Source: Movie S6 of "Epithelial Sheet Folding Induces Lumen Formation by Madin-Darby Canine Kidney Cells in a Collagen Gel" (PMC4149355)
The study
The authors grow sheets of Madin-Darby canine kidney (MDCK) epithelial cells on a soft collagen type I gel, cover them with a second collagen gel, and film how the cells respond. They also test the roles of cell adhesion, cell polarity and the stiffness of the surroundings.

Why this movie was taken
It is one of four movies of sheets cut into letter shapes (L, O, V, E) with a micromanipulator before the overlay; this one is the "E". No inhibitor or other treatment is mentioned. It is a single-panel, label-free phase-contrast time-lapse (10x objective), with no fluorescent marker. The E-shaped sheet lies near the centre; the paper does not describe the other cell-covered areas at the left and right edges. Filming started immediately after the overlay. The methods give one image every 5 min, and 1 s of video is stated to be 30 min of real time. No clock or scale bar is visible in the first and last frames; total duration and scale are not given.

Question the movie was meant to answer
How does a sheet cut into an arbitrary shape behave after the collagen overlay, and what happens to its edges, its interior and its overall outline over time?

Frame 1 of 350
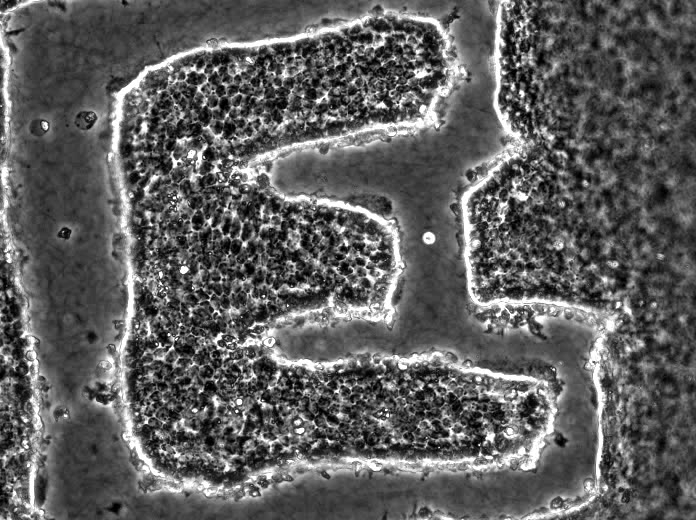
The MDCK cells form a cohesive epithelial sheet, held together by cadherin junctions and a contractile actomyosin network. On a single collagen gel, such cells normally anchor their basal side to the matrix through integrins and keep a free apical surface facing the medium. The overlay takes that free surface away by presenting collagen to the apical side too. In other work, MDCK monolayers sandwiched this way reorganise their polarity and can form lumens or tubules. The experiment asks how the sheet resolves this conflict when its outline is arbitrary, with straight flanks, convex arm tips and concave notches all offering free edges.

At this moment the sheet is still an intact E. Its interior cells are small, tightly packed and polygonal, with nearly continuous borders, as in a dense, mature epithelium. A strong phase halo lines the margin, suggesting an abrupt step in thickness, perhaps because the cut edge has recoiled or is slightly raised. Rounded cells and fragments cling to the cuts, especially at the notch ends, and are probably damage from the micromanipulator. No broad lamellipodia reach into the cleared collagen, so the edge cells have not visibly begun to migrate. The neighbouring sheets also have sharp free edges, offering an untailored comparison.

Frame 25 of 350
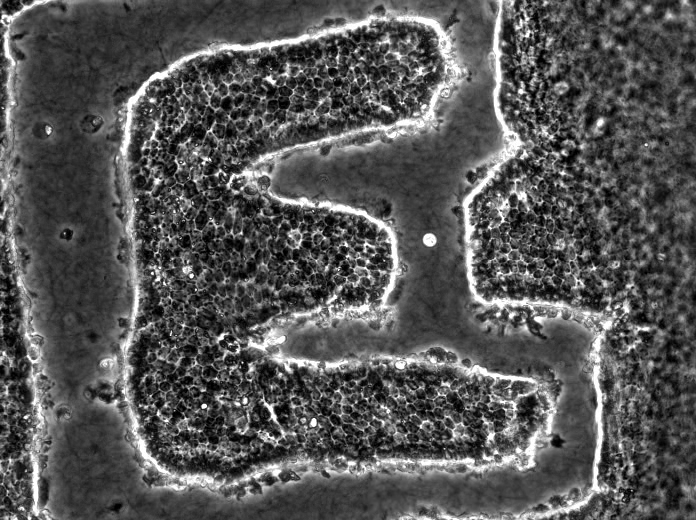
The sheet stays cohesive and begins, at most, a slight inward contraction; it does not spread into the cleared collagen. Over roughly 45 min (counting distinct pictures as 5 min apart, because the file shows many pictures more than once), the spine of the E moves gradually inward, by about one cell width at its upper corner and less lower down, while the arm tips and notches barely move. Debris in the adjacent gap shifts the same way, but less, and the bead on the opposite side hardly moves. Simple stage drift would not produce this uneven pattern. Actomyosin tension, passed through cadherin junctions and integrins, is probably pulling on the soft gel, although settling of the fresh overlay could also contribute.

Interior cells keep their packed, polygonal arrangement. Their borders look much crisper by the end, but part of this arrives with a focus change, so it is weak evidence for junctional remodelling. A bright cleft appears between cells in the lower arm, perhaps a small fold or separation. Edge cells still extend no visible lamellipodia.

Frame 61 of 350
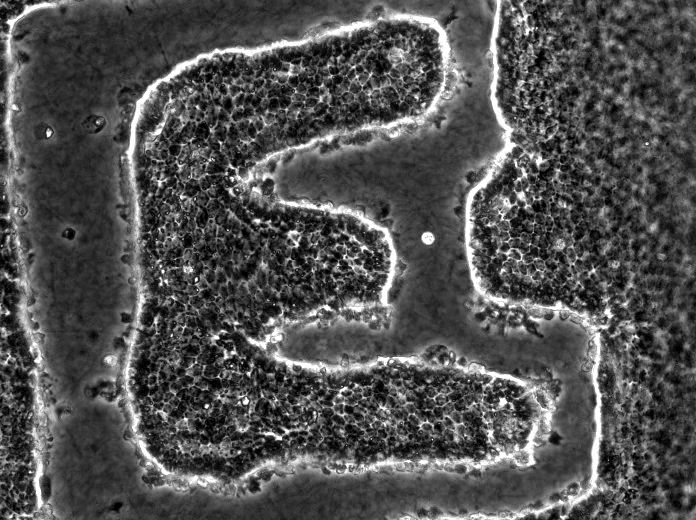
The sheet is still contracting while keeping its E outline, and its margin now shows the first sign of bending. Over about 1 h, the upper spine draws further inward, while the lower spine and arm tips move little. Debris beside the spine shifts slightly the same way, and the left-hand sheet and the recess opposite the upper arm creep toward the E, consistent with cells pulling the surrounding gel through their matrix adhesions. The bulge facing the middle arm does not follow; its lower part edges back, so each sheet probably also pulls on its own margin.

Just inside the upper spine corner, where retraction is greatest, a bright crease gradually develops parallel to the edge. It is probably a strip of edge cells lifting or starting to fold over their neighbours, though local cell separation could look similar. The ragged end of the upper arm also smooths, perhaps through tension along its edge cells.

In the lower arm the steep cleft noted earlier fades, but a shorter crease running along the nearby margin brightens at its foot and persists, so bending may be starting there too. Interior cells remain packed and cohesive, and no broad lamellipodia invade the collagen.

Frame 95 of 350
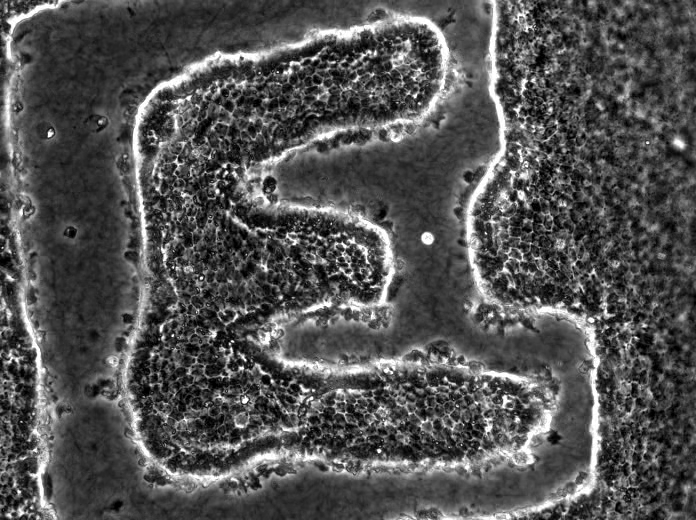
The sheet's edges are now probably folding inward over the neighbouring cells, turning the local bend at the upper spine corner into a remodelling of much of the margin. Over about 45 min, the corner crease lengthens and its inner front moves deeper into the sheet, while the outer edge retracts much less. That mismatch favours a strip rolling or sliding over the epithelium over simple shrinkage of the whole sheet.

The change is slow at first, then spreads quickly toward the end: darker bands with sharp inner borders appear down the spine, under the upper edge of the middle arm, and along both sides of the lower arm. Arm tips lag. Edge cells may be using the overlay as a second adhesive surface, pulling through integrins while cadherins drag followers along; pure thickening or multilayering remains possible.

The E outline survives and interior cells stay packed, so folding begins at free edges. No lumen can be identified yet.

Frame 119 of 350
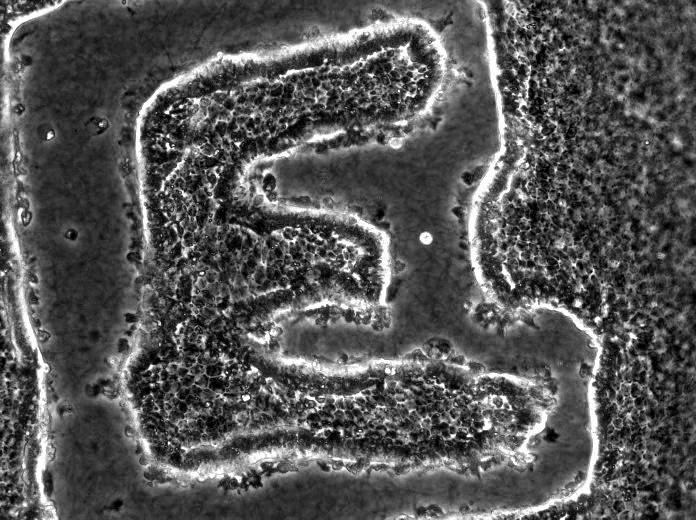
The folding has become a nearly continuous process around the E: a band of epithelium is probably advancing inward over the cells beneath, led by its former free edge. Over about 35 min, the front lengthens along the upper arm and turns around its tip, which lagged earlier. The notch bases and middle arm also develop broad bands, some with cusped fronts where neighbouring segments meet. The fronts move inward by a few cell diameters while the outer contour barely shifts, strengthening the case for folding over whole-sheet contraction.

Fine striations perpendicular to the margin appear in the bands, perhaps cells stretched as cadherins pull followers behind edge cells gripping the overlay. The lower spine and ragged lower-arm tip remain less organised, possibly because of cutting damage or weaker overlay contact.

Similar fronts now appear in the flanking sheets, so a free edge, rather than the E shape itself, seems sufficient to start folding. Interior cells remain packed, and no enclosed lumen can be resolved.

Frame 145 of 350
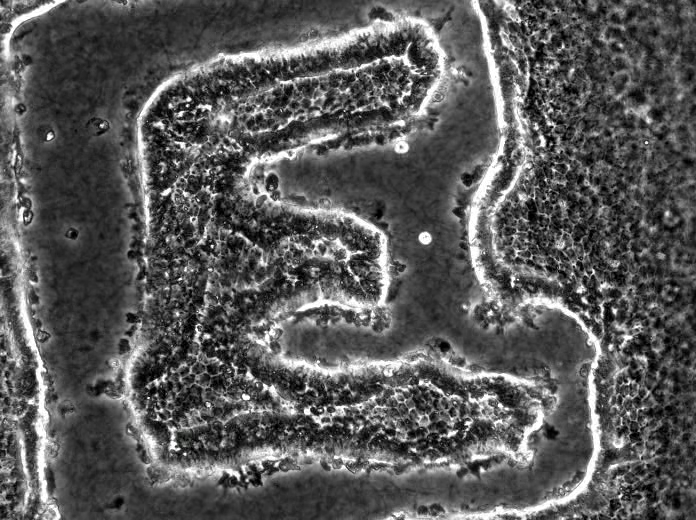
The folding sheet is now probably covering much of its own interior, as fronts from opposite edges converge. Over roughly 35 min, the lower spine joins in: a front becomes distinct about midway through the interval and sweeps toward the notch side. Its earlier lag therefore reflected delay, not an inability to fold. In the upper spine, bands from the flank and notch nearly meet, while the middle arm's single-layered area shrinks between fronts from both sides and the tip.

The cells' clear polygonal borders give way to darker, granular texture behind each front, as expected if a second cell layer now overlies them. The outer contour hardly moves, so general contraction explains little of this. Integrin traction on the overlay, transmitted through cadherins, remains the likely drive. At the notch-side edge of the upper arm, a rounded body separates from the margin and is left in the gap, probably a dead or damaged cell shed as the edge rolls.

Wide parts of the lower arm and lower spine corner remain uncovered, and the upper-arm fronts advance only modestly. The flanking sheet's band also broadens and becomes more continuous. Where fronts approach, fusion cannot be confirmed, nor can a lumen be resolved.

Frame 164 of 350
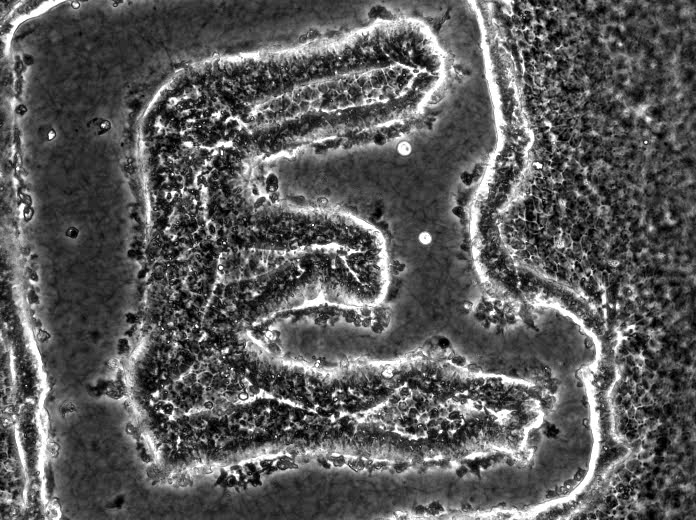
Opposing folds are now meeting, so the E is probably becoming two-layered along the middle of its arms and spine. Over about half an hour, the middle arm's fronts draw together into a bright seam with branches toward the tip corners, leaving a shrinking wedge of exposed cells at its base. In the lower arm, fronts from its two long edges touch partway along and split the uncovered epithelium into two islands. An irregular seam also forms down the upper spine, where flank and notch bands converge. The upper arm narrows to a strip, its fronts joining in a Y near the tip.

In the arms these seams run near the midline, as expected if fronts from both edges advance at similar rates, so the cut outline largely sets where they meet. In the upper spine the seam lies nearer the notch, consistent with the earlier start of the flank front. Cells there may be forming new cadherin contacts, but phase contrast cannot distinguish fusion from abutment, or show a lumen.

The outer contour scarcely retracts. The neighbouring sheet's front becomes cusped, with fine lines radiating from its points, perhaps cells or collagen under tension.

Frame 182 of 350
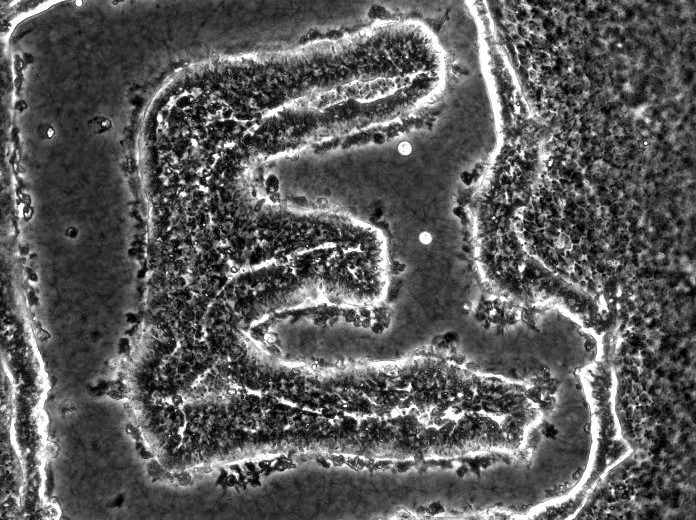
The folds are now closing over most of the remaining exposed epithelium, so much of the E is probably a two-layered sheet with its former free edges apposed along the midlines. Over about half an hour, the middle arm's basal wedge closes into a single seam reaching toward the spine, and its branches to the tip corners become less distinct. In the lower arm, the outer island collapses steadily into a ragged seam, while a small triangle persists at the spine corner. The upper arm lags, its strip of polygonal cells narrowing mainly as the notch-side front advances.

In the upper spine, the seam breaks into scattered bright patches within uniform granular texture. This could mean that edge cells are establishing contacts and sealing the gap, though neither junctions nor a lumen can be resolved.

The neighbouring sheet's front has no nearby opponent and keeps moving inward, fastest behind the bulge facing the E, while its lower cusp stays nearly fixed, perhaps held by a local attachment. The E's outer contour remains stable, so these advances still fit folding better than bulk contraction.

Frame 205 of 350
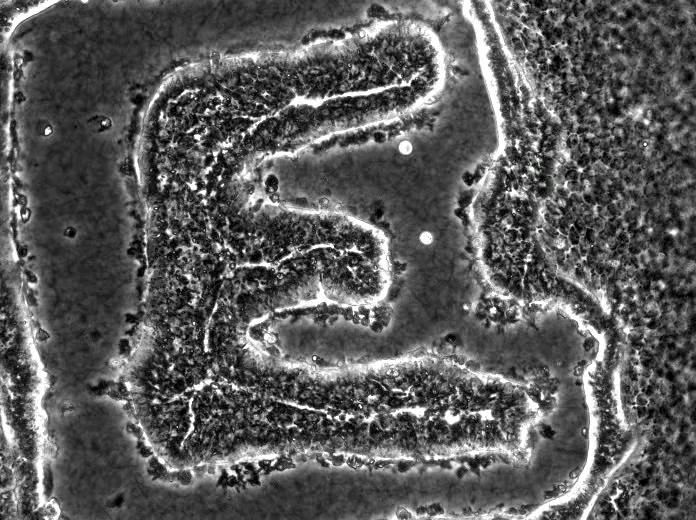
The E's folds have now closed over the last sizeable exposed patches, so most of the sheet is probably two-layered. Over about 35 min, the lagging upper arm zips shut: its lens of polygonal cells closes from the spine end toward the tip, leaving one seam about midway through its width. Edge cells meeting at the narrow end probably draw the next pairs together, though ordinary front advance across a tapering gap would look similar.

At the lower spine corner, the exposed triangle collapses into a three-armed seam as three fronts meet, while a sharper seam joins the middle arm's base and runs down the spine. Older seams thin or break up in places, compatible with sealing, but bright gaps persist in the lower arm and no lumen is resolvable.

The neighbouring sheet's front still moves inward, and its previously fixed lower cusp loses its sharp point late on, perhaps as a local attachment yields. The E's outline remains nearly unchanged.

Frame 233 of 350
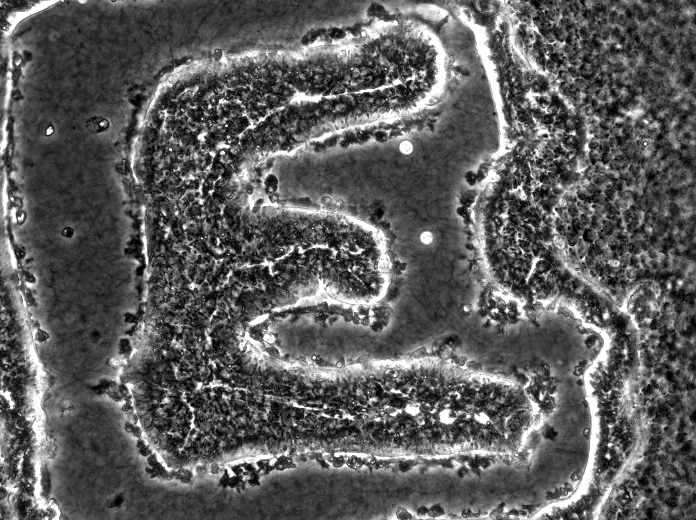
The E has moved from front advance to sealing: its former edges now meet along every arm and are probably forming cadherin contacts, turning the folds into a continuous upper layer. Over about 35 min, the upper-arm seam gradually narrows, while the middle-arm and spine seams break into short segments among granular cells. In the lower arm, the elongated gaps shorten into a few compact, bright patches that persist. These could be unsealed holes under tension or fluid pockets trapped between layers; phase contrast cannot tell which, so they are not evidence of lumens.

The neighbouring sheet, with no opposing front nearby, keeps folding. Its upper segment advances as a rounded lobe, while the stretch just below lags, leaving a deepening indentation. Cells there may be held by local attachments or coupled less strongly to their neighbours. Farther down, the formerly pointed front smooths and moves inward, supporting release of a local restraint.

The E's outline changes little, so its quieting probably reflects fronts running out of exposed epithelium rather than a general loss of motility. Debris in the gel beside the spine, drawn toward the E earlier, now creeps back outward, suggesting that traction on the gel is beginning to relax.

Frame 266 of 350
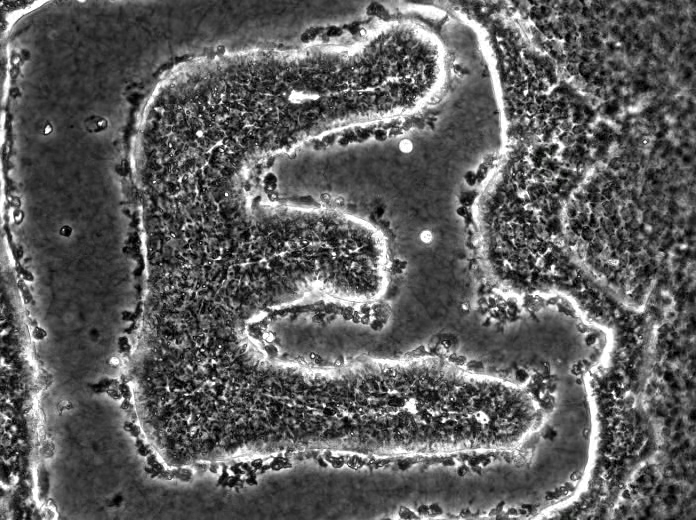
The E's folds continue to seal, while the neighbouring sheet keeps folding unevenly. Over about 45 min, the thin part of the upper-arm seam breaks into points, but the broad bright slot near mid-arm keeps its size, and the middle-arm and spine seams break into dots among granular cells. In the lower arm, the middle of three gaps disappears abruptly late on, and the one nearest the tip shrinks modestly around a dark inclusion, perhaps a cell or debris. The gaps close separately, probably as cells around each one contract or crawl together and join through cadherins.

In the neighbouring sheet, the upper front advances several cell diameters while the stretch below hardly moves, deepening the indentation. The lower front also moves inward and forms a sharp corner, suggesting a new local restraint. Continued folding here supports the view that the E stopped when its fronts met. The E keeps its shape while debris beside the spine goes on drifting slowly outward, and no lumen is resolvable.

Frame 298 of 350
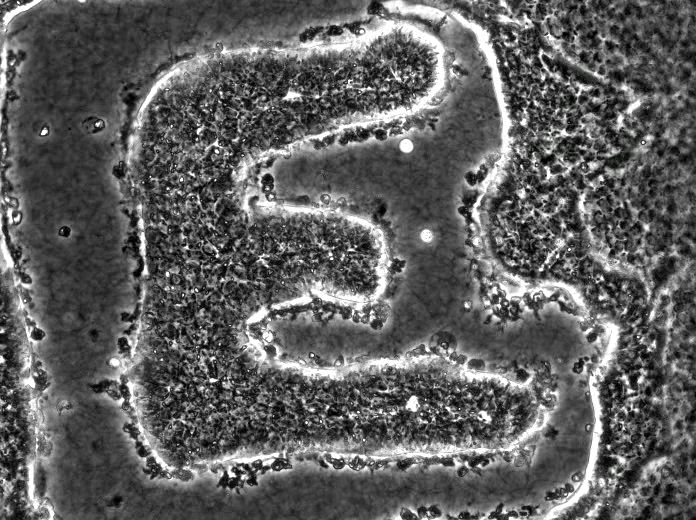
The E has largely run out of folding to do and is slowly closing its last gaps, while the neighbouring sheet continues to fold. Over about 50 min, the upper-arm gap contracts from an elongated slot to a small compact patch less than half its area, and the inclusion-bearing gap near the lower-arm tip narrows. The larger gap beside it shrinks less, so each seems limited locally, perhaps by trapped fluid or debris. The remaining middle-arm seam fades mostly in the last third of the interval, probably as its edges seal.

In the neighbour, the stretch that lagged at the indentation now creeps inward, showing that its cells were delayed rather than permanently arrested. Its sharp lower corner blunts about midway, then a dark area develops there as the adjoining front shifts inward. The restraint I suspected has probably yielded, although stacked cells at a junction between two folds could look similar.

The E keeps its outline, but debris beside the spine still moves outward, so its pull on the gel is probably still easing and the folded sheet is not yet in mechanical balance. Still, no lumen can be resolved.

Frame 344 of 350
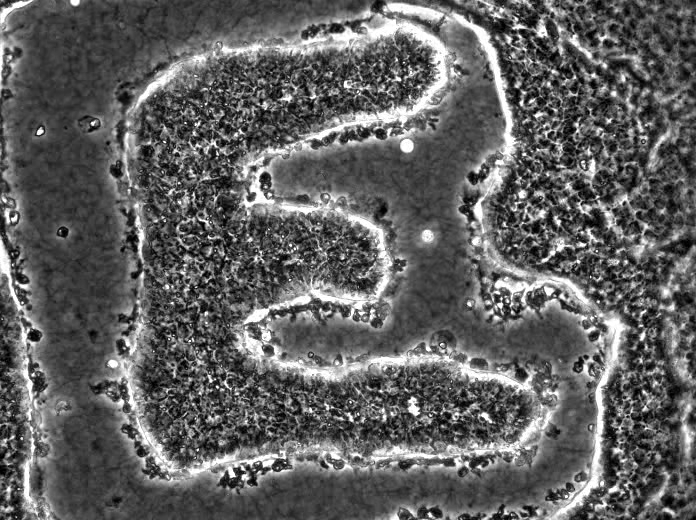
The E is finishing its closure and holding its shape. Over a little more than 1 h, the upper-arm gap shrinks steadily to a few small bright points, and the inclusion-bearing gap near the lower-arm tip narrows but does not close. The other lower-arm gap hardly loses area and breaks into adjoining pieces, so trapped fluid or unsealed holes remain possible. Elsewhere the E is granular epithelium with its seams almost gone.

The upper spine edge continues to ease slightly outward, and debris beside it moves the same way while the bead and the shed rounded cell in the notch region stay put. Early traction on the gel is probably relaxing, although crowding within the folded sheet could also push outward.

In the neighbouring sheet, the laggard stretch advances several cell diameters, mostly late, and its deep indentation becomes shallower as the upper front also moves on. Cadherin-linked cells probably pull their slower neighbours along. Folding here thus continues where uncovered epithelium remains, whereas the E has used up its own. A two-layered E is the likely end state, but phase contrast cannot confirm an enclosed lumen or a polarity reversal.

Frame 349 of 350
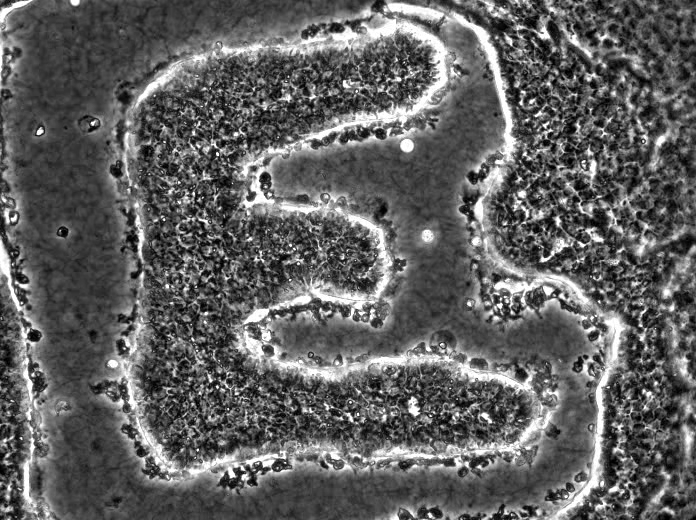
The E has reached a near-steady state: over this last interval of about 5 min, a single new picture, its outline, notches and granular interior do not visibly change. With little exposed epithelium left for the edges to cross, that is expected, but so short a time cannot show that the layers are mechanically balanced. The cluster of bright gaps in the lower arm persists, as do small bright patches in the upper arm and near the lower-arm tip. They may be incomplete seals or trapped fluid.

In the neighbouring sheet, the fronts remain distinct but barely advance. Their small brightness changes are too slight to call progress or arrest over so short a time.

Across the movie, the free edges probably folded inward over the epithelium and met near midlines set by the cut shape, preserving the E while making it two-layered. Integrin grip on the overlay and cadherin coupling remain inferred, and neither a lumen nor a polarity change is shown.

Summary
MDCK cells act as a connected sheet: in other work, cadherins transmit actomyosin force between neighbours and integrins grip collagen. The overlay offers a second adhesive surface, probably letting free edges crawl back over their own epithelium. Absolute times are uncertain. The 350 frames hold only about 100 distinct pictures, so at 5 min per picture the movie lasts about 8-9 h; 29 h would need every frame to be a new picture. The E first contracts slightly without spreading, most at the upper spine. A crease appears there by frame 61 (about 1.7 h), and inner fronts line much of the margin by frame 95 (2.4 h). They surround almost the whole E by frame 119 (3 h) and converge over frames 145-182 (3.5-4.7 h), replacing polygonal borders with granular texture. The last large exposed patches close by frame 205 (just over 5 h). Seams then shorten and break up, probably as opposing edges join, and the E changes little by the end, with small bright gaps left. The flanking sheets fold too; the one facing the arms continues while uncovered epithelium remains. A two-layered E is the likely product. In the paper's three-dimensional movie of overlaid MDCK cells, seen side-on, the sheet edge rolls up and advances back over the sheet as a second layer, which supports this reading.

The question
The cut sheet folds inward from its free edges while keeping its overall shape. Edges do not invade the cleared collagen: inner fronts separate from a fairly stable outer margin (frames 95–145). The interior stays packed until fronts cover it, and opposing fronts meet near the midlines of the arms and, in the upper spine, nearer the notch (frames 164–205). The L-shaped sheet and an uncut island in companion movies close the same way, so the E shape is not special. Corners and ragged tips become rounder, but the arms and notches survive to frame 349. The movie clearly answers what happens to edges and outline, but only partly what happens inside. Phase contrast alone supports two layers without proving them, and shows neither a lumen, junctional fusion nor polarity reversal; the authors title the companion movies of cut sheets lumen formation.

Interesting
1. The upper spine moves inward until about frames 164–205, and nearby debris follows; the debris then returns gradually, reaching or passing its starting place by frame 349. Gel traction may build while folds advance and relax once they meet, though overlay settling is possible. I am confident of the debris movement, less of its cause. Traction microscopy with beads in both gels, with and without blebbistatin, would test it.

2. Fronts advance unevenly: the neighbour's cusps sharpen and later blunt, and a laggard stretch eventually catches up. Local attachments may hold cells until tension frees them. The pattern is clear, the mechanism a guess. Live actin and paxillin reporters, plus laser cuts beside a cusp, would distinguish restraint from slow motility.

3. Bright gaps persist in the lower arm, and tiny ones in the upper arm, after most seams fade. They close one by one and at different rates. They may be unsealed holes, trapped fluid or early lumens; I am confident only of their persistence. Confocal stacks with E-cadherin, podocalyxin and a fluid tracer would separate these.

